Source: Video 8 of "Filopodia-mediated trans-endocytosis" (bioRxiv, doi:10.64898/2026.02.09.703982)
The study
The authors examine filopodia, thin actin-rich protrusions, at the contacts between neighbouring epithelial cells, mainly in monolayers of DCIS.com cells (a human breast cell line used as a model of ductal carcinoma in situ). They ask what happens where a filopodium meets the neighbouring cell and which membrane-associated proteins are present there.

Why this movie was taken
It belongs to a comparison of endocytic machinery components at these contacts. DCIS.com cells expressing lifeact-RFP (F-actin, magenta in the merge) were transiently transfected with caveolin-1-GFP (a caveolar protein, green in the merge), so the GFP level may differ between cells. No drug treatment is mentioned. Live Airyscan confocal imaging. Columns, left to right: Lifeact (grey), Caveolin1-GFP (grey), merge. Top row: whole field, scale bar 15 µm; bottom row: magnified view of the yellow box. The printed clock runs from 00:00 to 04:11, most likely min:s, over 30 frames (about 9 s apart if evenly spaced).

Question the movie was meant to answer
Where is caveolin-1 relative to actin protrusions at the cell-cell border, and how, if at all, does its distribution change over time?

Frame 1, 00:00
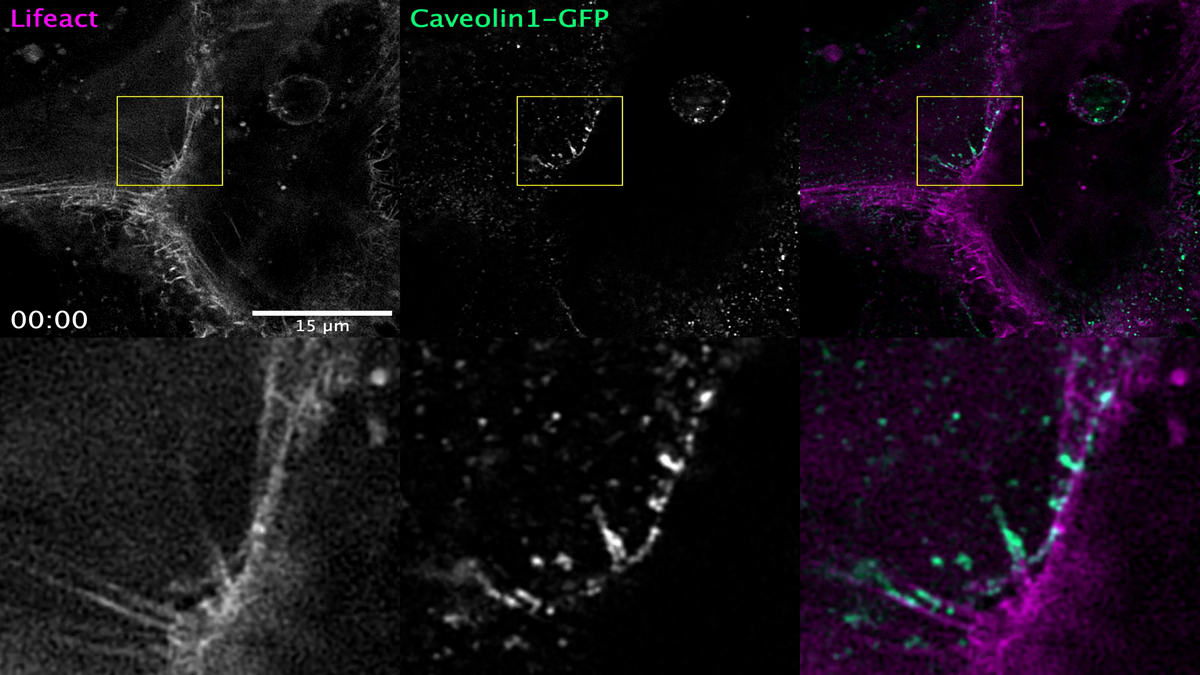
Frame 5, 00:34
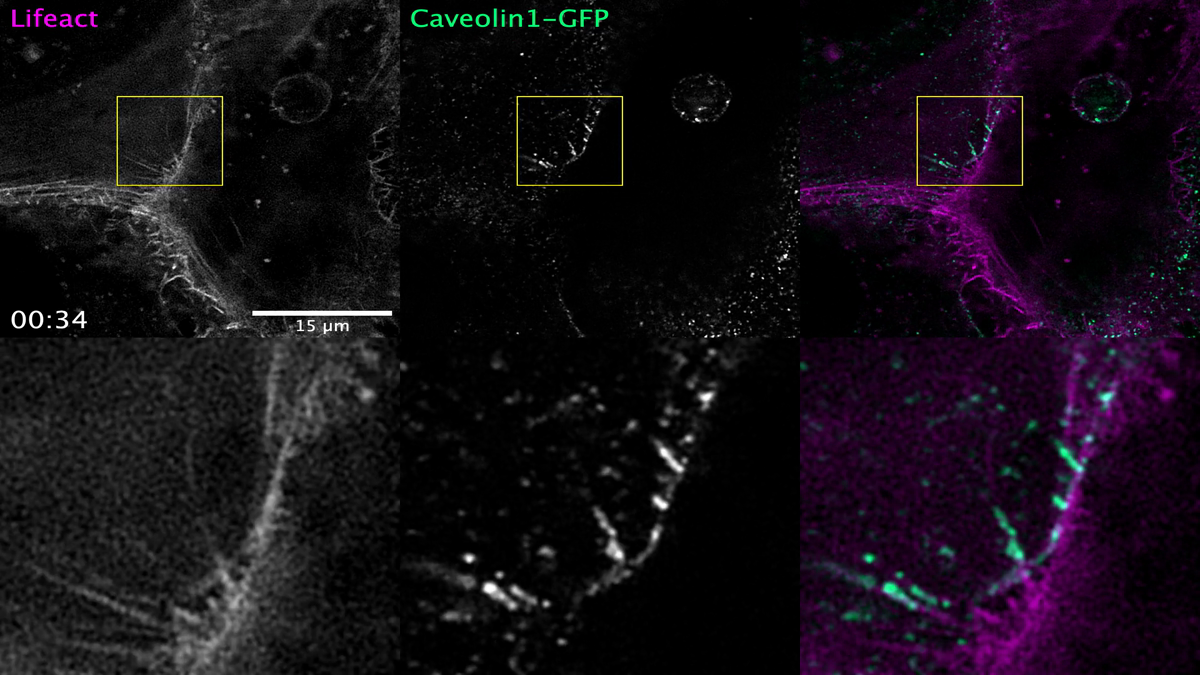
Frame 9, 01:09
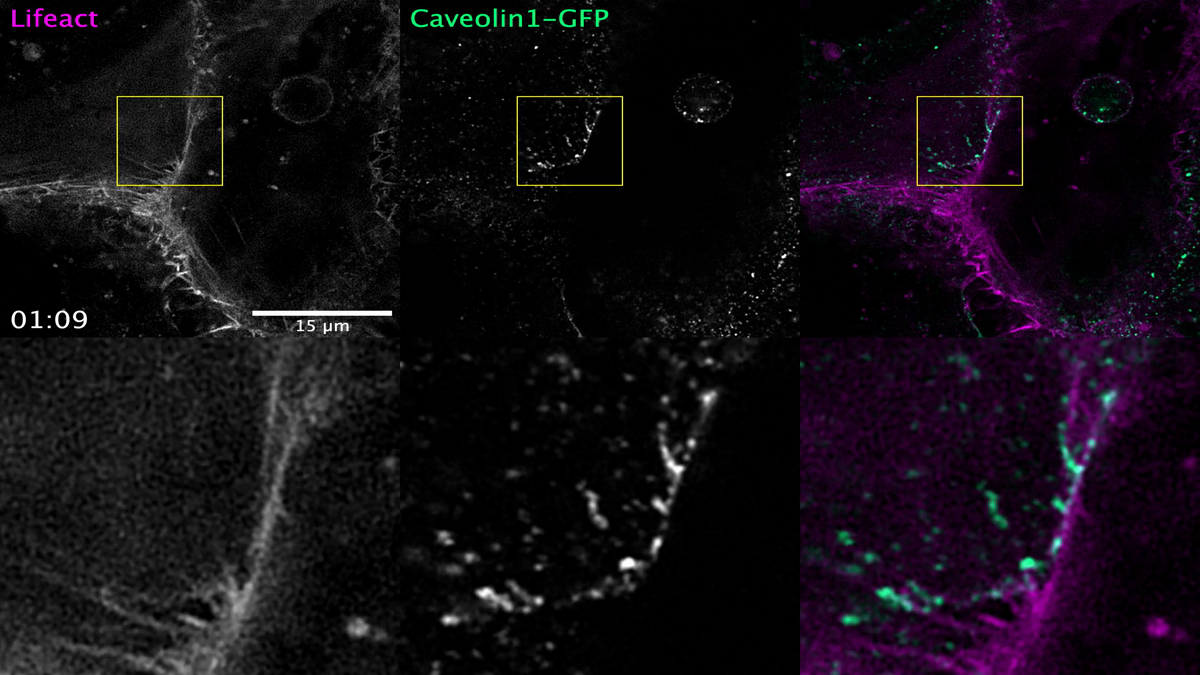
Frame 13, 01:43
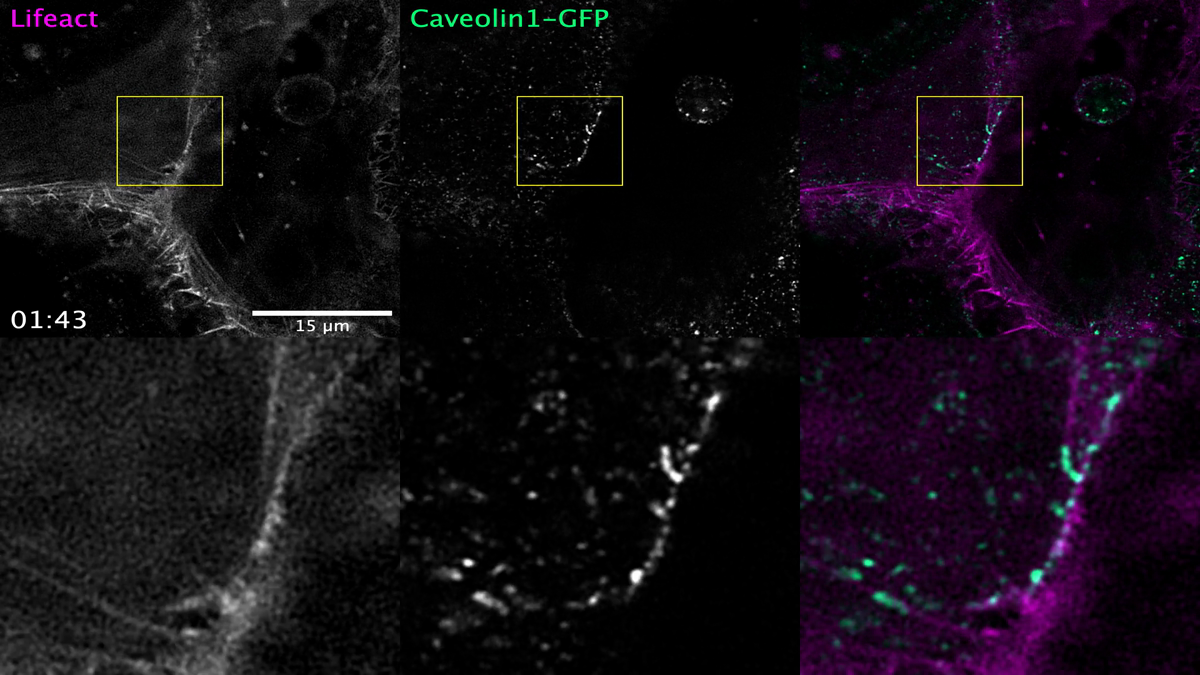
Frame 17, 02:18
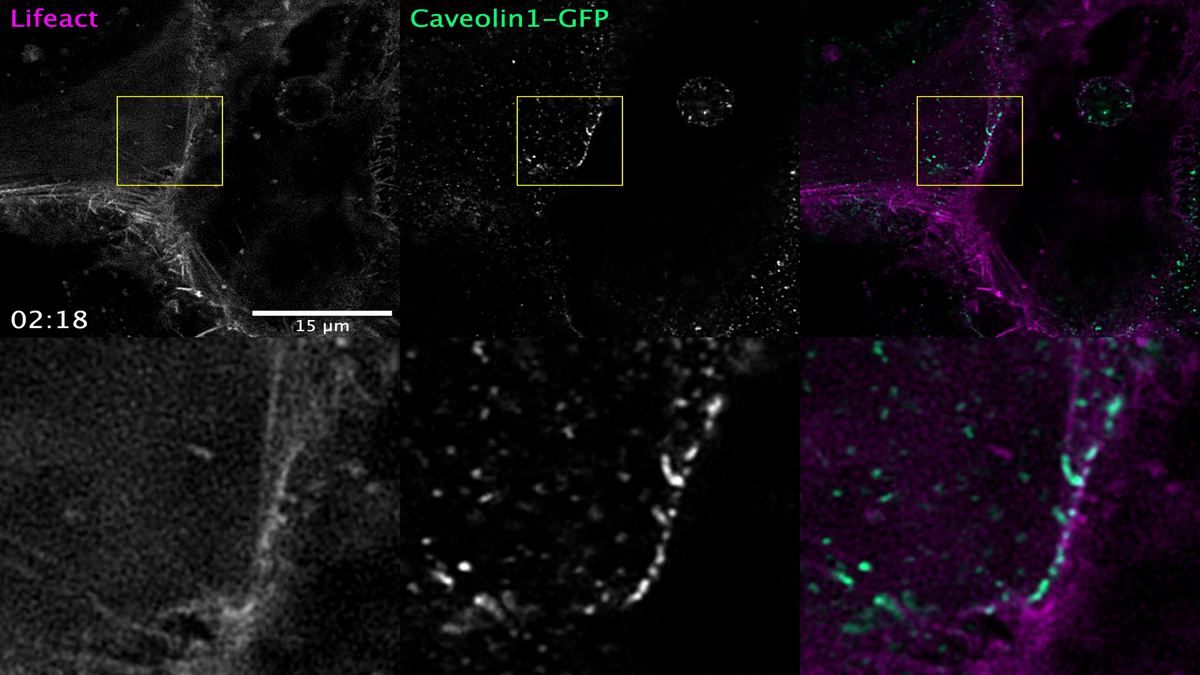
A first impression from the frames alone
Caveolin-1 divides into a tip-following spot and a stranded streak as a filopodium retracts. Seen: the streak is continuous with the border until about frame 6. It thins above a bright basal spot in frame 7 and a gap is open by frame 8. The spot then moves back with the shortening actin while the distal part stays almost in place, bends, and is only faint puncta by frame 13. Inference: a membrane tubule ahead of the tip broke, leaving one caveolin-1 pool attached to the tip or its surrounding membrane and another in the receiving cell. This could be an uptake event triggered by retraction, possibly including filopodial material. A link that became too dim or left focus is the main alternative.

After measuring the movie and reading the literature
A caveolin finger breaks beside a neighbour's filopodium
In one event, a caveolin-1 streak lying along and beyond a neighbour's filopodium thins and breaks in two within about half a minute; only after the break does the filopodium clearly shorten, with the near piece at its front, while the far piece bends and fades.

What speaks against the finding comes first. The first reader says the caveolin-1 streak splits as the filopodium retracts. A tip measurement over nine settings puts the actin end at 1.55-1.63 µm from frame 1 to 8 and lower only from frame 9, whereas the gap is open at frame 8. An earlier threshold measure drifted inward before then, so slight early withdrawal remains possible, but retraction as trigger is not supported. There is one event, in one movie and one plane.

The split itself is there. A caveolin-1 streak lies along and beyond a short filopodium that enters the GFP-positive cell. Its weakest point falls from 114-129 to 95, 54, 28 and 2 in frames 5-8. Two of four other structures, a hook and a spur on the border, stay clearly joined to frame 16; rod B mostly does; rod A loses connectivity by about frame 8 without a visible two-way split. Focus and mean are flat. Afterwards a bright spot at the actin front returns to the border at about 0.8 µm/min, and the far rod stays, turns and fades.

Whether membrane was cut is open, about 50%. Before the gap, signal moved from the distal to the proximal part, as caveolin draining along an unbroken tube would do. Later independent movement favours a cut. Whether the far piece holds filopodial material is undecided: a weak lifeact excess is present before the break and uncertain after it, and is not bleed-through, since 80 puncta show none. That faint actin also makes 'ahead of the tip' uncertain.

The paper largely anticipates this. The Video 8 legend names caveolin-1 internalisation. Fig. 3D and Video 5 part C show a PACSIN2 finger breaking with a spot left on the short filopodium and a rod beyond, and Fig. 4D shows a MYO10 tip staying in the neighbour. The nearest outside paper opened, on Listeria spread, has a caveolin-1 streak on the recipient invagination and apparent scission. What remains is small: the same split in the caveolin-1 channel, and an order, break before clear shortening, in one event. It needs z-stacks, separate membrane labels and counts over many filopodia.

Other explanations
1. No scission: caveolin redistributes along a continuous tube, or the link is thin or out of plane (about 42%). For: distal loss with proximal gain before the gap, single plane, clipped black level, rod A connectivity also drops. Against: pieces later move and bend independently.
2. Two unrelated overlapping structures drift apart (about 6%). Against: collinear streak in frames 1-5.
3. Focus, bleaching or display artefact (about 2%). Against: flat focus and mean, hook and spur joined through frame 16.
4. If scission: dynamin-type versus mechanical is untested. The spot speed, about 14 nm/s, is below the roughly 50 nm/s in PMC5576516, and it is measured after the break, so it does not support friction-driven cutting.
5. Far-piece fade by leaving the plane, dispersal or trafficking: not separable.

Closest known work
Nearest: the source preprint (opened), Fig. 3D and Video 5 part C: same cells and geometry, PACSIN2 instead of caveolin-1. New remainder: the same split in the caveolin-1 channel, and a break that precedes clear shortening, in one event.
PMC6974566 (opened, passages): caveolin-1-mCherry trailing streak on recipient invaginations in Listeria spread, retained after apparent scission; bacterial cargo, no returning pool in the passages read.
PMC12421892 (opened, passages): donor and recipient membranes followed as Listeria protrusions resolve; no caveolin focus in the passages read.
PMC5576516 (opened, passages): scaffolded tubes break on elongation; possible mechanism only.
PMC6750930, PMC4947187, PMC8110786: abstracts only.

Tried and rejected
Retraction as trigger: tip timing against it. Global focus loss, bleaching, repeated frames. GFP bleed-through into lifeact: excluded with 80 puncta, replacing the three-puncta control in a check. Lifeact in the stranded piece: inconclusive. Automated detached-object count mixed border and fingers. Threshold actin tip failed after frame 12. Rod A as a second event: connectivity drops but no two-fate split seen. My first draft's 'little signal lost' and 'sharp fade' were too strong: 14% loss and a steady decline from frame 8, steeper at frame 13.

